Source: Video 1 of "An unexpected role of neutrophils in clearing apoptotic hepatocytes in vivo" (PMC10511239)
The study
The authors examine which phagocytes are found with apoptotic hepatocytes in human and mouse liver, and how these cells behave, using stained tissue sections, electron microscopy, cell culture and imaging in living mice.

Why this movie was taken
It is part of the live imaging of the liver in anaesthetised wild-type mice, with no neutrophil depletion. The abdomen is opened and the liver exposed; labels are injected intravenously, about 1 h before imaging according to the methods. Green is anti-Ly6G antibody, which marks neutrophils; red is Annexin V, which marks apoptotic cells; overlap of the two appears yellow or orange. Images come from a Cellvizio confocal miniprobe system, as a single two-colour, roughly circular field on black. Scale bar 50 µm. No clock is printed in the frames shown, and the frame interval is not stated. Video 2 of the paper is a companion recording of the same kind.

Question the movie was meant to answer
Where are neutrophils relative to Annexin V-positive cells in the living liver, and does either signal change in position, size or brightness over time?

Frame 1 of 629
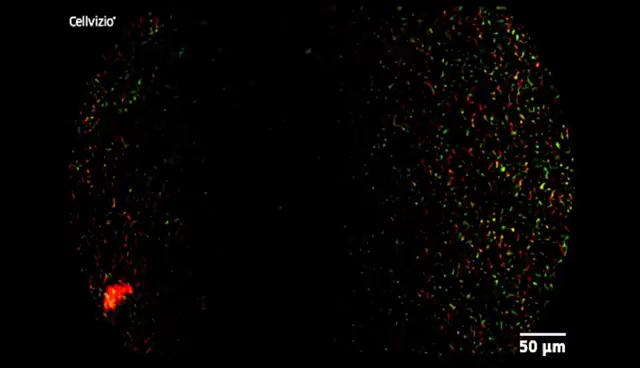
The living mouse liver is built of plates of hepatocytes separated by sinusoids, capillaries whose fenestrated lining lets plasma proteins reach the hepatocyte surface. Neutrophils travel these channels and can slow, adhere and leave them. A dying hepatocyte exposes phosphatidylserine on its outer membrane, normally an "eat me" signal to phagocytes. In liver that work is usually credited to Kupffer cells, the resident macrophages (PMC5790054). The experiment asks whether neutrophils also attend these cells: injected Annexin V reports exposed phosphatidylserine, and anti-Ly6G reports neutrophils.

At the start, one strongly Annexin V-positive body stands out near the edge of the field. It is roughly 30 µm across and angular, a size that fits one apoptotic hepatocyte or a small cluster of remnants and is too large for a single neutrophil, about 10 µm wide. Faint orange-yellow patches along one flank and within it show some Ly6G signal overlapping Annexin V, so a neutrophil may already be on or in the dying cell. That overlap is only a few small spots, two of them lying where the probe itself has bright specks, so at this moment it is a hint and not a cell. Projected overlap cannot separate contact from engulfment, and a dying neutrophil could carry both labels. The scattered specks elsewhere are mostly a few micrometres wide and recur at the same places in the companion recording, so they are fibre-probe background and not cells. Hepatocytes and vessel walls are unlabelled.

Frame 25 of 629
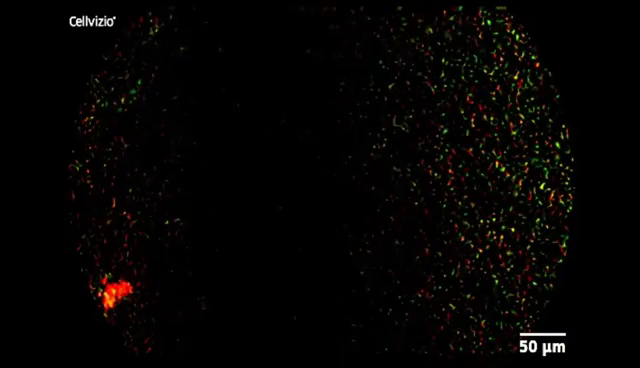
The dying cell holds its state over most of this interval: the Annexin V-positive body keeps its outline with phosphatidylserine still exposed, while Ly6G overlap on the same flank strengthens a little in the first frames and then holds. Any neutrophil there is therefore not passing by in the sinusoidal flow, and I see no new neutrophil arrive.

The body creeps only about 1-2 µm, gradually, while the surrounding specks stay exactly fixed. The tissue is thus already sliding slowly under a stationary probe background. Only in the last frame does the outline change: its Annexin V-positive area grows by a few per cent, its far arm looks broader, and a small Annexin V-positive spot a few micrometres wide brightens beside its upper flank. That spot could be an apoptotic fragment or bleb, but it was faintly present before, and so abrupt a change is more simply explained by breathing or pulse moving the liver and bringing a slightly different plane into view. Clearance is not evident yet.

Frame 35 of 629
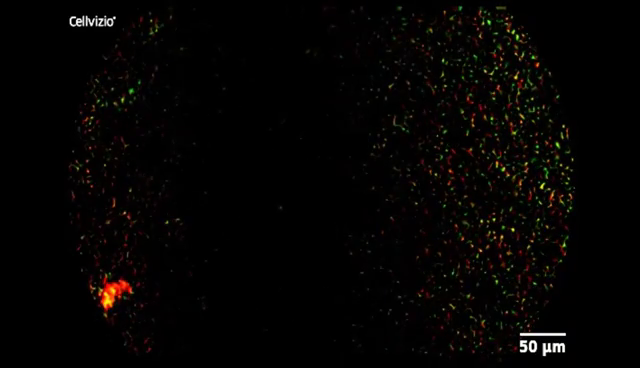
A neutrophil on the dying cell comes into clearer view while the corpse keeps its phosphatidylserine exposed. Ly6G overlap jumps between frames 29 and 31 along the same flank and in a neighbouring patch, then stays at the higher level; Annexin V remains strong. In the same step the corpse shifts sideways by about 2 µm and a Ly6G-positive patch far from it also brightens. Liver movement bringing an attached neutrophil into better focus explains all three, and it needs no spreading or pushing into the corpse. I see no separate neutrophil crawl in.

The opposite arm of the body narrows and curves, and the small spot beside its upper flank shrinks back to a strand in the same step, which argues against a released bleb.

Away from the corpse, an Annexin V-positive, Ly6G-negative particle about 5 µm wide appears at frame 29 and, if it is the same one, lies about 42 µm further on at frame 33. So rapid a displacement suggests carriage in a blood channel, perhaps as an apoptotic fragment or phosphatidylserine-exposing platelets or vesicles, though no vessel is labelled to confirm it.

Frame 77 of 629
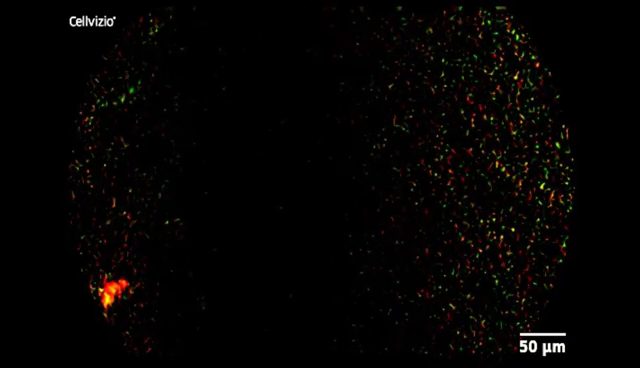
The dying cell becomes more compact while neutrophil signal stays fixed to it. Its Annexin V-positive arm loses its downturned tip by about frame 45 and ends as a rounded knob, about 4-5 µm shorter, while the main body drifts only about 1 µm and stays strongly labelled. The new shape lasts to the end of the interval, so a single breath or pulse is an unlikely cause. The arm may be contracting as the apoptotic cell's cortex tightens, or an attached neutrophil may be taking up that end, although slow tissue drift through the focal plane could look the same.

Ly6G overlap persists on the lower flank at about the same total, and the neighbouring patch becomes more diffuse and orange, so the neutrophil shows no steady spread across the cell. No separate neutrophil arrives, and exposed phosphatidylserine remains strong: the corpse is reshaped, in projection at least, but not yet cleared.

The small Annexin V-positive, Ly6G-negative particle seen earlier in the unlabelled tissue now moves on at roughly 1 µm per frame along a gentle curve, appearing only intermittently until about frame 71. It has slowed sharply and may be rolling or squeezing along a sinusoid. It does not go toward the corpse.

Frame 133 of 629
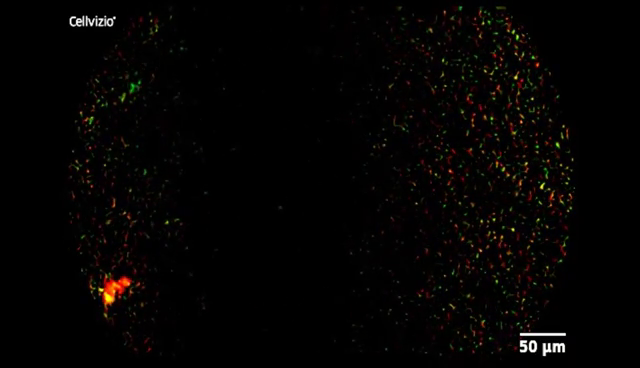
The neutrophil stays attached to the dying cell, and its Ly6G signal strengthens while the corpse keeps its exposed phosphatidylserine. On the lower flank the overlap becomes slightly rounder, about 12-13 µm long and 7-8 µm wide, close to the size of one neutrophil, and overlap in the middle of the body fades toward Annexin V alone. A neutrophil may be relaxing from a stretched shape or settling into a pocket in the corpse, but the change in form is small.

The far knob broadens and moves 2-3 µm outward, leaving a clearer waist behind it. The whole corpse drifts about 1-2 µm in the same direction, which accounts for part of this. The earlier shortening is partly reversed, so steady contraction or uptake of that arm now looks less likely; lobing of the apoptotic cell or slow tissue tilt would fit better.

Far from the corpse, two Ly6G-positive, Annexin V-negative patches become more distinct at almost the same time, around frames 83-89. They may be separate neutrophils, and their joint appearance suggests that the liver moved them into focus. Neither approaches, and Annexin V gives no sign of clearance.

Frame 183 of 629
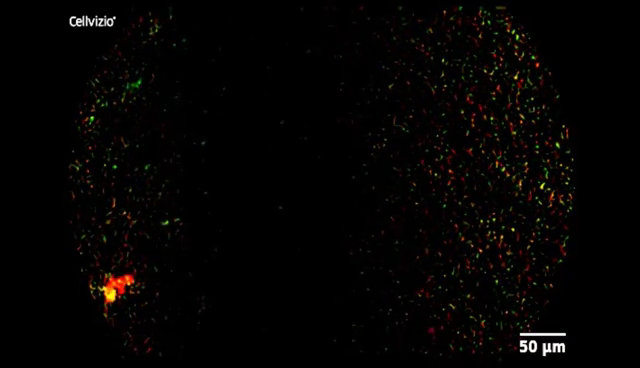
The neutrophil stays attached to the dying cell for most of this interval: the Ly6G overlap keeps its form on the lower flank, and the corpse keeps its exposed phosphatidylserine. This persistence supports stable adhesion, with no steady spread or clearance.

Only in the last few frames, from about 179 to 183, does the pair change. The overlap patch becomes broader and more uniform, reaches up the flank and joins the small spot beside it, while the Annexin V-positive arm becomes a smoother bar extending about 3 µm further out. A neutrophil spreading along the corpse could produce this, but the neutrophil patch and the far knob both jump by about 3 µm in nearly the same direction. At the same moment the distant Ly6G-positive patch changes from an upright to a flatter form, a second one steps the same way, and a third lights up abruptly where there was none. Sites so far apart changing together reflect liver movement to a new position or focal plane, not coordinated cell responses. A larger patch after such a step would not by itself show spreading; only continued growth with the tissue still would.

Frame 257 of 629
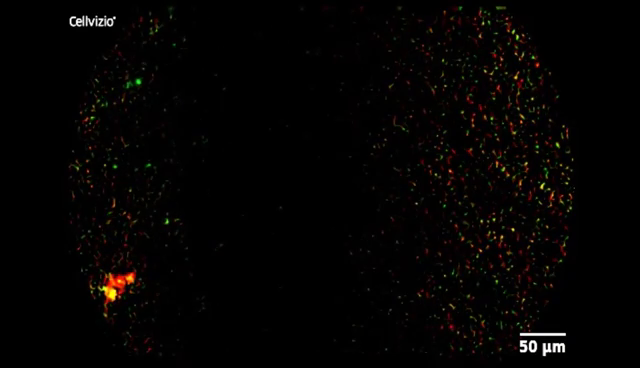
The neutrophil remains attached to the dying cell, and Ly6G overlap now builds at other points on the corpse. Over this interval the far knob gains an orange patch about 8-9 µm wide and the middle of the body a smaller yellow spot, while the main patch on the lower flank becomes slightly narrower and more ragged. A second neutrophil could be coming into view at the knob, or the first could be extending across the corpse. Antibody sticking to dead-cell membrane or a slow focus change could also do it, and no neutrophil is seen travelling there.

The main patch keeps the larger size it took on in the last step but does not grow further, which fits a lasting change of position better than spreading. The Annexin V-positive waist before the knob narrows slightly, from about 10 to 8 µm, though the labelled area does not shrink: no clearance. The distant Ly6G-positive patch condenses into a bright spot about 6 µm wide without approaching.

On the far side of the field, an Annexin V-positive, Ly6G-poor particle about 5-6 µm wide advances some 27 µm between frames 195 and 257, flickering in and out of view. It may be an apoptotic fragment, or cells or platelets exposing phosphatidylserine, creeping along a sinusoid.

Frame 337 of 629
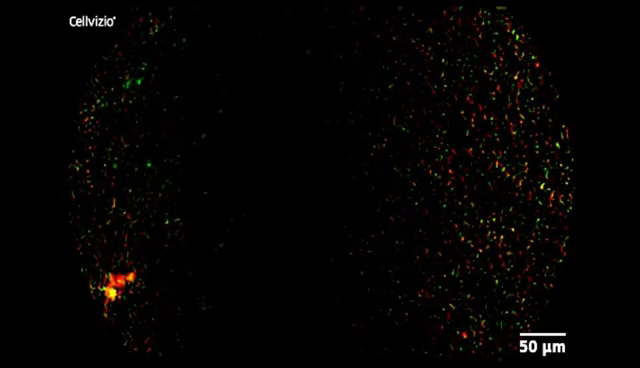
The dying cell's phosphatidylserine-exposing area shrinks while the neutrophil on its lower flank stays put. Annexin V retreats by several micrometres from the underside of the corpse's middle, and the bridge to the far knob narrows from about 7.5 to 5 µm. The labelled area falls by about 14%, and its brightest part by a quarter. The loss is gradual and lies beside Ly6G overlap, so local removal or fragmentation of the corpse is possible. But two of the smaller distant Ly6G signals also dim over the interval, so a slow focus change could contribute.

The main overlap patch remains about 10 µm wide, the size of one neutrophil, and the orange knob and middle spot persist. That makes flicker unlikely at those sites without proving a second neutrophil. The distant Ly6G-positive spot becomes smaller and slightly dimmer, with faint pieces beside it, and does not approach; it still could be a neutrophil.

The far Annexin V-positive particle keeps travelling, a net 16-17 µm, but it slips back by about 8 µm around frames 311-329 before going forward again. Such stop-and-go motion suggests something catching on a vessel wall, or breathing shifting the tissue; it carries little Ly6G, so it is not a clear neutrophil arrival.

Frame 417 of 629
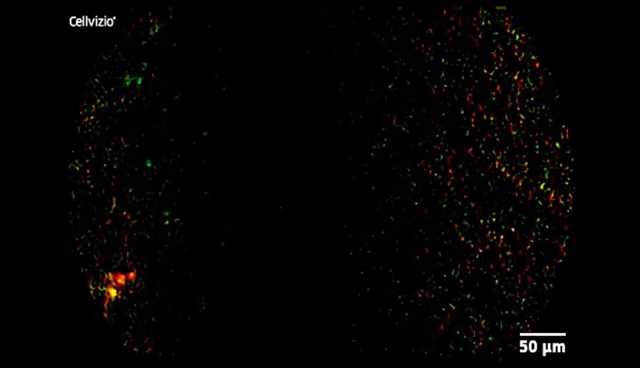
The dying cell is separating, at least in projection, into rounded lobes while its neutrophil holds position. Over the interval the Annexin V-positive middle draws in to a lump about 12 µm wide, the bridge to the far knob thins to a faint link, and the flank joining the middle to the neutrophil dims. This continues the earlier narrowing without refilling, so fragmentation into apoptotic bodies becomes more plausible, with the neutrophil perhaps helping. Distant Ly6G spots mostly hold or brighten slightly, so field-wide defocus explains it less well, though local tilt remains possible.

The main Ly6G overlap shrinks to a core about 8 µm wide with a more orange margin: the neutrophil may be rounding up or sinking out of the optical plane. Overlap also shifts toward Annexin V at the knob, which weakens my suggestion of a second neutrophil there. All three lobes stay brightly labelled, so clearance is still not shown, and no neutrophil arrives or leaves.

The separate Annexin V-positive particle on the far side advances only another 8-9 µm and is still seen about there at the interval's end, so it may be lodging in its channel.

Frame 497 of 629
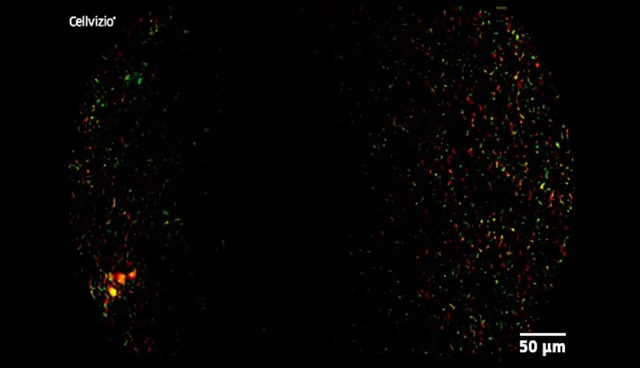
The dying cell's lobes become more distinct while a neutrophil-sized Ly6G overlap stays at the same site, so the pair looks stable in position but less continuous. The dim material between that overlap and the middle lobe recedes to leave a narrow dark gap, and the link to the far knob fades further. The lobes hardly move apart. This fits an apoptotic hepatocyte dividing into bodies, or thin connections being taken up by a phagocyte, but I cannot see material passing into the neutrophil.

The overlap's bright core tightens to about 7-8 µm and loses its side link, consistent with a neutrophil rounding up or withdrawing a process. The middle lobe turns somewhat more orange, perhaps from closer Ly6G contact. However, the distant Ly6G spots also fade late in the interval, bringing slow focus drift back as an explanation for the lost links. Annexin V stays strong in the lobes: fragmentation is plausible, clearance is not shown.

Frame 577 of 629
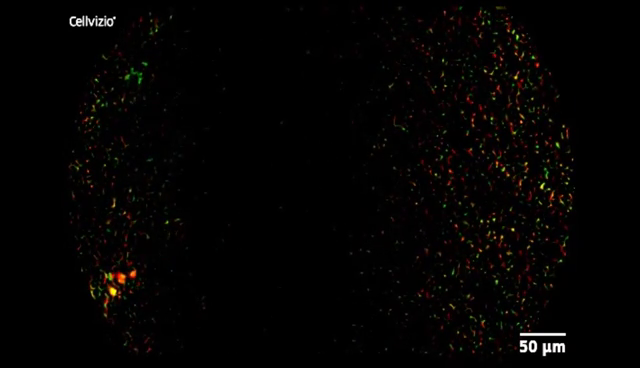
The apoptotic cell now looks like separate bodies, while its attached neutrophil neither moves off nor spreads. The far knob loses its Annexin V-positive inner edge and becomes a compact body about 7 µm wide, with a gap of roughly 5 µm from the middle lobe. Its centre hardly moves, so the gap opens by loss of connecting material in this plane and not by the body drifting away. Fragmentation remains plausible, with the link retracting, being taken up, or slipping out of focus.

The neutrophil-sized overlap keeps its 7-8 µm core, which supports stable adhesion. Total Ly6G over the corpse hardly falls while Annexin V area drops by about an eighth. That selective loss fits shedding or uptake of phosphatidylserine-exposing material better than simple defocus, although bleaching of the Annexin V dye would look alike. The knob loses its yellower centre, further weakening the case for a second neutrophil there. The small spot beside the middle lobe shifts toward Ly6G alone, but it lies among fixed probe specks present since the start, so it is probably background uncovered as Annexin V recedes and not a neutrophil process. One large distant Ly6G patch persists, while a smaller one that had faded does not return, so a focus change remains possible. Phosphatidylserine remains exposed on the lobes: no clearance.

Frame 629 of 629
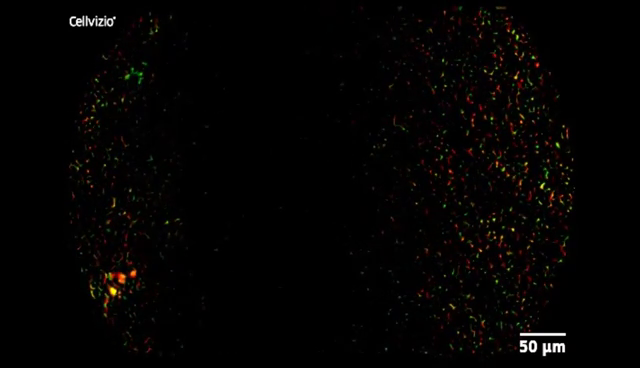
The attached pair barely changes as the recording ends: the neutrophil keeps its 7-8 µm overlap core at the same site, and the apoptotic bodies still expose phosphatidylserine. The far body stays about 7 µm wide, and its roughly 5 µm gap from the middle lobe neither widens nor refills. The separation is therefore more than a brief fluctuation, although a lasting focus shift could preserve it too. The middle lobe's Annexin V-positive shoulder thins to a strip reaching the small Ly6G spot, a change too slight to call uptake.

Across the movie, a neutrophil probably stays bound to one dying cell while that cell's labelled connections are lost. This fits fragmentation, perhaps with neutrophil help, but engulfment is not resolved. The persistent double label could mean a neutrophil lying against or holding corpse material, or one exposing phosphatidylserine itself. The distant Ly6G patch tightens slightly without approaching. I saw no clear recruitment, departure or complete clearance.

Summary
In the liver, plasma-borne labels reach hepatocytes through fenestrated sinusoids. Annexin V reports phosphatidylserine, the "eat me" lipid exposed by dying cells, and anti-Ly6G reports neutrophils. Without a frame interval, I can only give times as frame numbers.

At frame 1, an Annexin V-positive body about 30 µm across, probably one apoptotic hepatocyte, carries only faint Ly6G overlap. The overlap strengthens abruptly at frames 29-31 and again at 179-185, each time together with a jump of the tissue and of distant Ly6G signals, so these gains mostly reflect what came into view. A neutrophil-sized patch, clear from frame 31, stays on the lower flank to frame 629, its core tightening to 7-8 µm. A neutrophil probably remains bound to the corpse throughout.

The Annexin V area stays near 600-675 µm² to about frame 300, then falls gradually to about 280 µm² at frame 629. The bridge to the far lobe narrows from about 10 µm (frame 183) to 5 µm (frame 337) and opens into a gap of about 5 µm by frames 577-629, although the remnants stay bright. Fragmentation or partial removal by the neutrophil fits, as does slow drift through focus or bleaching of the Annexin V dye. I saw no clear neutrophil arrival or departure, but small Annexin V-positive, Ly6G-poor particles do travel through other parts of the field.

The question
The movie answers it partly. On location, Ly6G signal lies on or in the one conspicuous Annexin V-positive body, clearest at frames 77, 257 and 417. On position, that overlap keeps its place relative to the corpse while both drift with the tissue; the only signals that travel independently are small Annexin V-positive particles (frames 29-71 and 183-401). On size and brightness, Ly6G overlap peaks near frame 257 and then becomes compact, while the Annexin V area roughly halves and splits (compare frames 1, 417 and 629) without disappearing. From frame 257 to 629 Annexin V area falls by nearly 60% but total Ly6G over the corpse by only about 30%.

Contact versus engulfment, and true loss versus focus change or bleaching, are unresolved. One corpse, no depth information and no hepatocyte or vessel label mean it cannot show how common this is or that neutrophils cause the loss.

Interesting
1. The corpse becomes separate lobes whose centres spread by only 3-4 µm from frame 183 to 629, and its Annexin V falls more than its Ly6G. Connections may be digested or retract while the remnants stay confined. Video 2 shows the same unequal loss, so it is either shared biology or shared dye bleaching. Moderate confidence in the separation, low in the cause. Test with z-stacks, bleaching controls and a hepatocyte membrane reporter, with and without neutrophil depletion.

2. Annexin V-positive, Ly6G-poor particles about 5 µm wide move along curved paths: one covers about 42 µm between frames 29 and 33 and then slows to about 1 µm per frame; another creeps about 50 µm between frames 195 and 401, with a back-step, and seems to stop. They may be apoptotic fragments, platelets or vesicles in sinusoids; in other work, phosphatidylserine-bearing microparticles circulate after liver ischaemia-reperfusion (PMC4164362). Moderate confidence in the motion, low in identity. Test with vessel and platelet labels and a known frame rate.

3. Distant Ly6G-positive, Annexin V-negative patches change shape but never approach the corpse. They and the corpse shift about 10 µm or more in the same direction between frames 77 and 629 while the probe's own specks stay fixed, which suggests shared tissue drift and patches that lie in the tissue. They may be resting neutrophils outside the corpse's signalling range. Low to moderate confidence. Test with a vessel label, drift correction, an isotype control antibody and tracking of many neutrophils by distance from corpses.

